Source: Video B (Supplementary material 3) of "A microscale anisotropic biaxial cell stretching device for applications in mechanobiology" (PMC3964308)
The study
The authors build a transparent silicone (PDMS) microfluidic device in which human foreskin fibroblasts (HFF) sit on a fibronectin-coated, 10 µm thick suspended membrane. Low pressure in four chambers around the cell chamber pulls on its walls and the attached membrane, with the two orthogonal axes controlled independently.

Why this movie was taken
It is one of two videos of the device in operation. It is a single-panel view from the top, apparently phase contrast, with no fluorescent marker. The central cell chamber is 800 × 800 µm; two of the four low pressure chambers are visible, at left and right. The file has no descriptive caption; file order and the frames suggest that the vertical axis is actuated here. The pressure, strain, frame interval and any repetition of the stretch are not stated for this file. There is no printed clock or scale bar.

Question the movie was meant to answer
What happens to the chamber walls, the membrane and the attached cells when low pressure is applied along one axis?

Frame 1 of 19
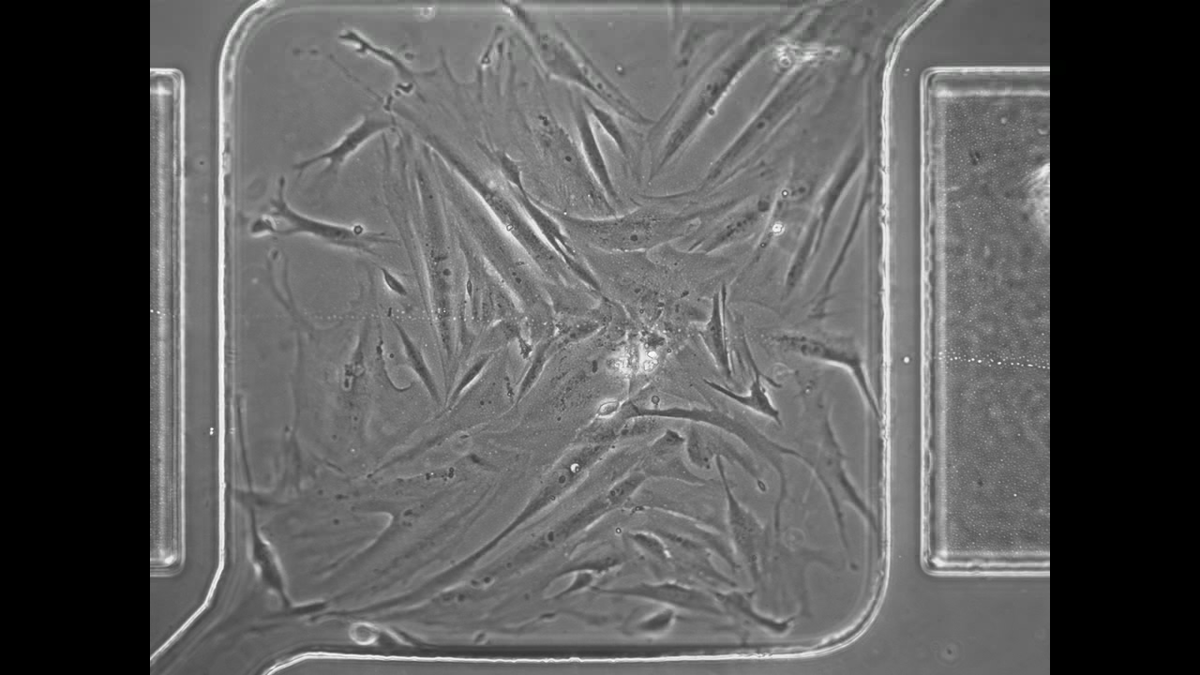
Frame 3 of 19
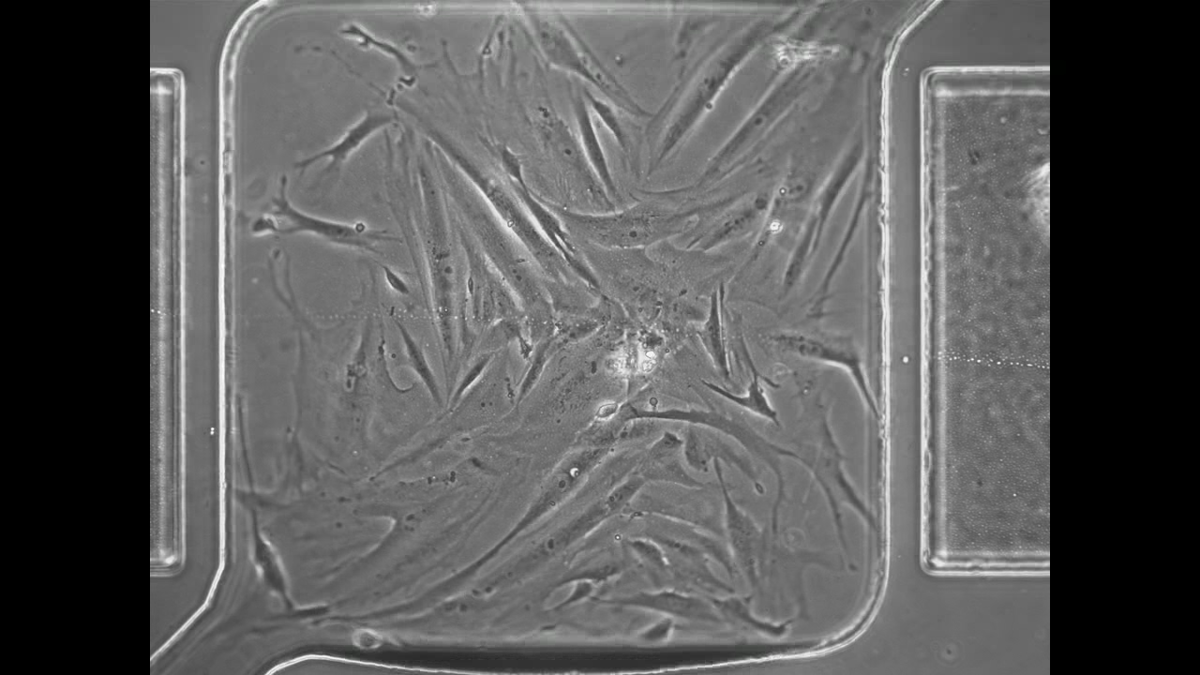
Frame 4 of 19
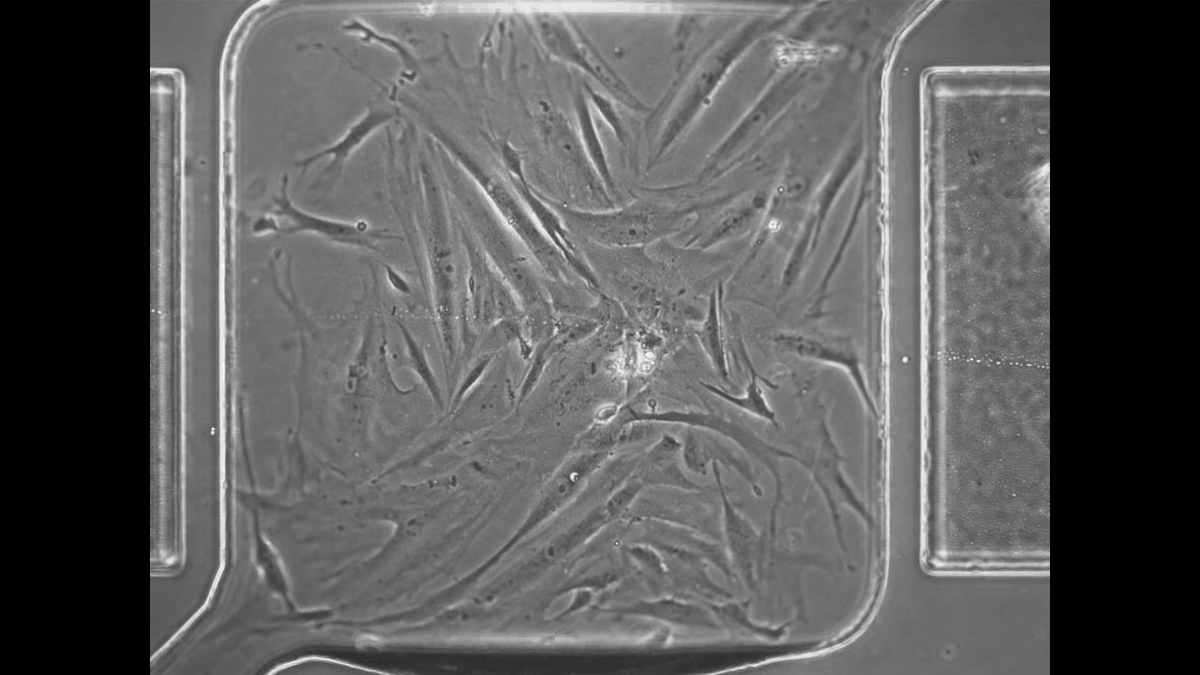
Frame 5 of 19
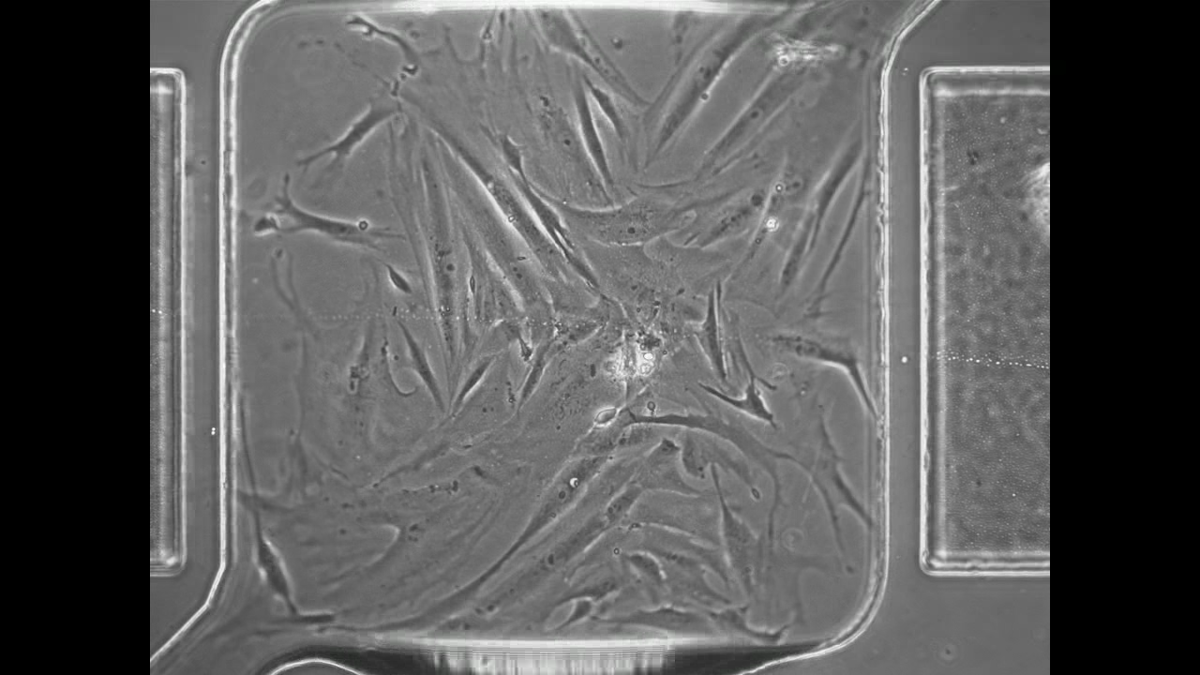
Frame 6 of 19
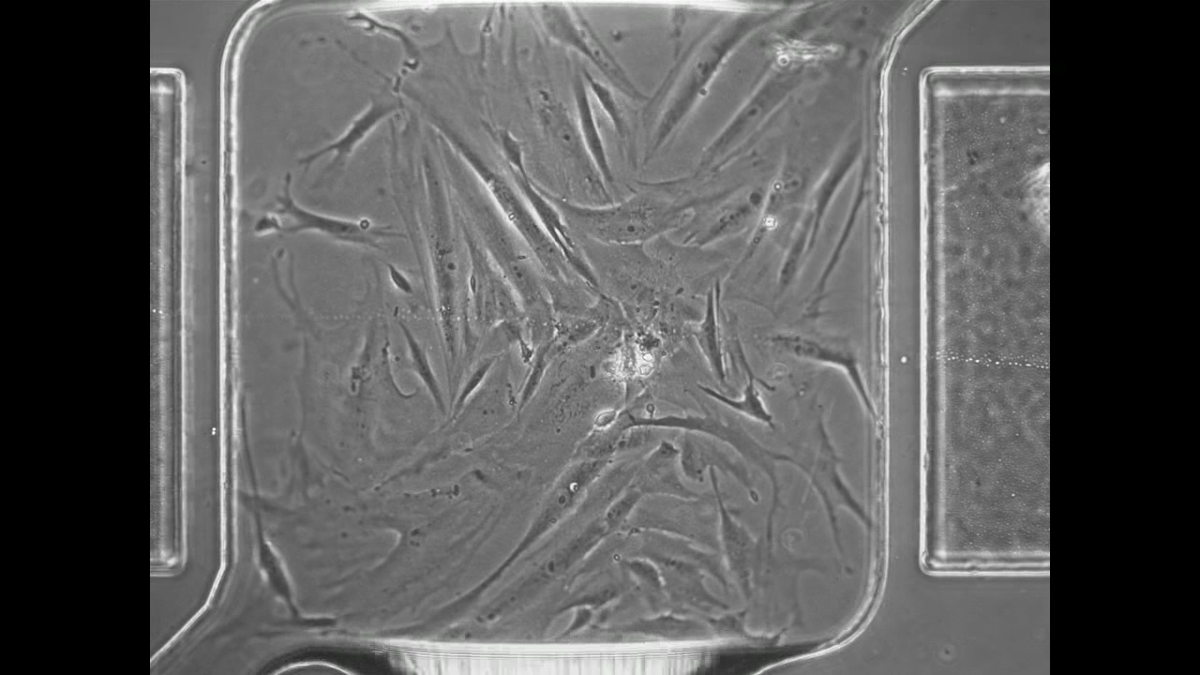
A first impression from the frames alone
The sequence counts out as an exact palindrome, so the release half is probably the loading half reversed. Seen here and in the notes: frames 2, 7, 12 and 17 are repeats, leaving 15 distinct images, which is 8 up to the peak at frame 10 and 7 after it. Frames 11 and 13 match frames 9 and 8, including the tilt of a loose rod, and the notes put frames 16 and 19 at the strain of frames 4 and 1. A perfectly mirrored series of 8 images gives exactly 15. The repeats come every five frames and are not mirrored about the peak, which suggests they were added by frame-rate conversion after the series was assembled. Inference: the movie may hold no release data, so the apparent elastic recovery of fibroblasts cannot be used as evidence that adhesions held.

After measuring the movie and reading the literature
The release half is the stretch played backwards
Both demonstration videos of this cell-stretching chip appear to show eight pictures of increasing stretch and then seven of them again in reverse order, so they say nothing about how the membrane and cells recover when the pull is released.

The movie appears to show fibroblasts on a silicone sheet being stretched vertically and then relaxing. Without time-stamped originals nobody can prove how it was made, but the relaxation is almost certainly the stretch shown backwards.

Frames 2, 7, 12 and 17 are repeats, leaving fifteen images, and 7 of 7 images after frame 10 match those before it in reverse order. The companion horizontal movie does the same, 7 of 7. Partners are displaced by a median of 0.03-0.10 px, against steps of 1.4-3.6 px, and fitted strain differs by at most 0.018 percentage points of a 14-15% peak.

The most telling object is one small dark rod near the left spindles. Following the membrane, it would turn smoothly from 8 to 7 degrees. Instead it reads 8, 13, 15, 12, 13, 0, 24 and 24 degrees, then 24, 0, 11, 11, 15, 16 and 8. Debris that wobbles freely has no reason to wobble back through the same angles. That it is free is inferred; a tether is possible but strained. In the companion movie the rod also mirrors, but its course is smooth, so it is weaker evidence.

The main objection is that mirrored partners differ more than true repeats do (2.4-3.7 against 0.3-1.7 grey levels), which the first reader said would refute the idea. I tested it. Re-encoding a known palindrome built from these frames gives partner differences mostly of 2-3.6 and repeat differences of 0.1-0.7. The same comparison recovers a planted lag of 5% of a step, while the published movies lie inside or next to the range of known palindromes. A lag near 1% would stay hidden. Image noise alone does not settle it: after registration, neighbouring images match about as well as partners.

The strain course reverses at full speed, a cusp that a sinusoid does not give. Shrinking steps resemble the paper's pressure calibrations, one with seven loads, but peak and first-step strains do not match them. Stills at stepped vacuum are a plausible source, untested.

The supplement says the videos show cells 'during one cycle', with no mention of reversal. Mirroring is an ordinary way to make a demonstration loop, and nothing here shows intent to mislead. The loading images are unaffected, and none of the five figures depends on the release half. The consequence is narrow: these two clips should not be used to infer elastic recovery, absence of hysteresis, or that adhesions survived release. It is a presentation artefact, not biology.

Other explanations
1. A real release at exactly matched pressures on an elastic sheet. For: stable deformation over 20 h (Supplementary Fig. 3, changes up to about 0.35%); a lag well under 5% of a step, down to roughly 1%, would be hidden by encoding. Against: the retraced rod, strain agreement within 0.02 percentage points in 14 of 14 pairs, shared residual detail. About 0.03.
2. A real-time sinusoid sampled symmetrically about the peak. For: 'one cycle', and Fig. 4 used 0.5 Hz sinusoids. Against: the cusp (1-cos misses by up to 15-16% of peak; a free sinusoid misses the peak by 7-9%) and phase lock needed twice. A triangular drive fits better (rms 2.6-3.4% of peak) but needs the same phase lock. Below 0.01.
3. The rod is tethered so tilt is a fixed function of strain. For: its centre moves with the membrane, and in ESM_2 its tilt is smooth. Against: swings of 12 and 24 degrees in opposite directions over successive steps. It would remove the strongest single item, leaving rival 1 more open.
4. Similarity created by the codec. Against: mirrored frames lie up to 18 frames apart with large motion between, and adjacent frames remain very different. Below 0.01.

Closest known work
PMC3964308 (opened): the source; same movies, described as one cycle, no reversal mentioned. Nearest.
PMC12846185 (opened at passages): finds inserted, deleted and duplicated frames in dashcam video from optical flow and frame difference; same kind of problem, different material, not a mirrored mechanical cycle.
PMC7005075 (opened at passages): another pneumatic PDMS stretcher; the passages found give no loading-unloading comparison.
PMC11637222 (abstract opening only): a stretcher for measuring properties such as hysteresis, which these movies cannot supply.
PMC13558592 (abstract opening only): frame-duplication forgery detection.
What is left as new is only the note that these two files are mirrored; six searches found nobody remarking on it.

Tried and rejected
Mean brightness as a lamp-flicker fingerprint: drifts with file order in places (for example 133.6, 129.4, 127.0 against 132.9, 128.6, 126.7 in a left strip), not decisive. Rigid-corner tracking: roughly mirrored in the main movie (differences up to about 0.2 px), unreliable in ESM_2 under large motion and shading change. High-pass correlation in the right chamber: dominated by file neighbours. Strain integrated image by image ends at -0.18% (ESM_2 -0.28%) rather than zero; direct comparison of frames 1 and 19 gives 0.002-0.005%, so this is accumulated error. The first reader's test, mirrored residual equal to repeat residual, fails for a true palindrome as well and so cannot refute. Main and ESM_2 frame 1 differ locally by about 4 px, but acquisition times are unknown. Checks failed on a library argument and were rerun as 15 and 16.

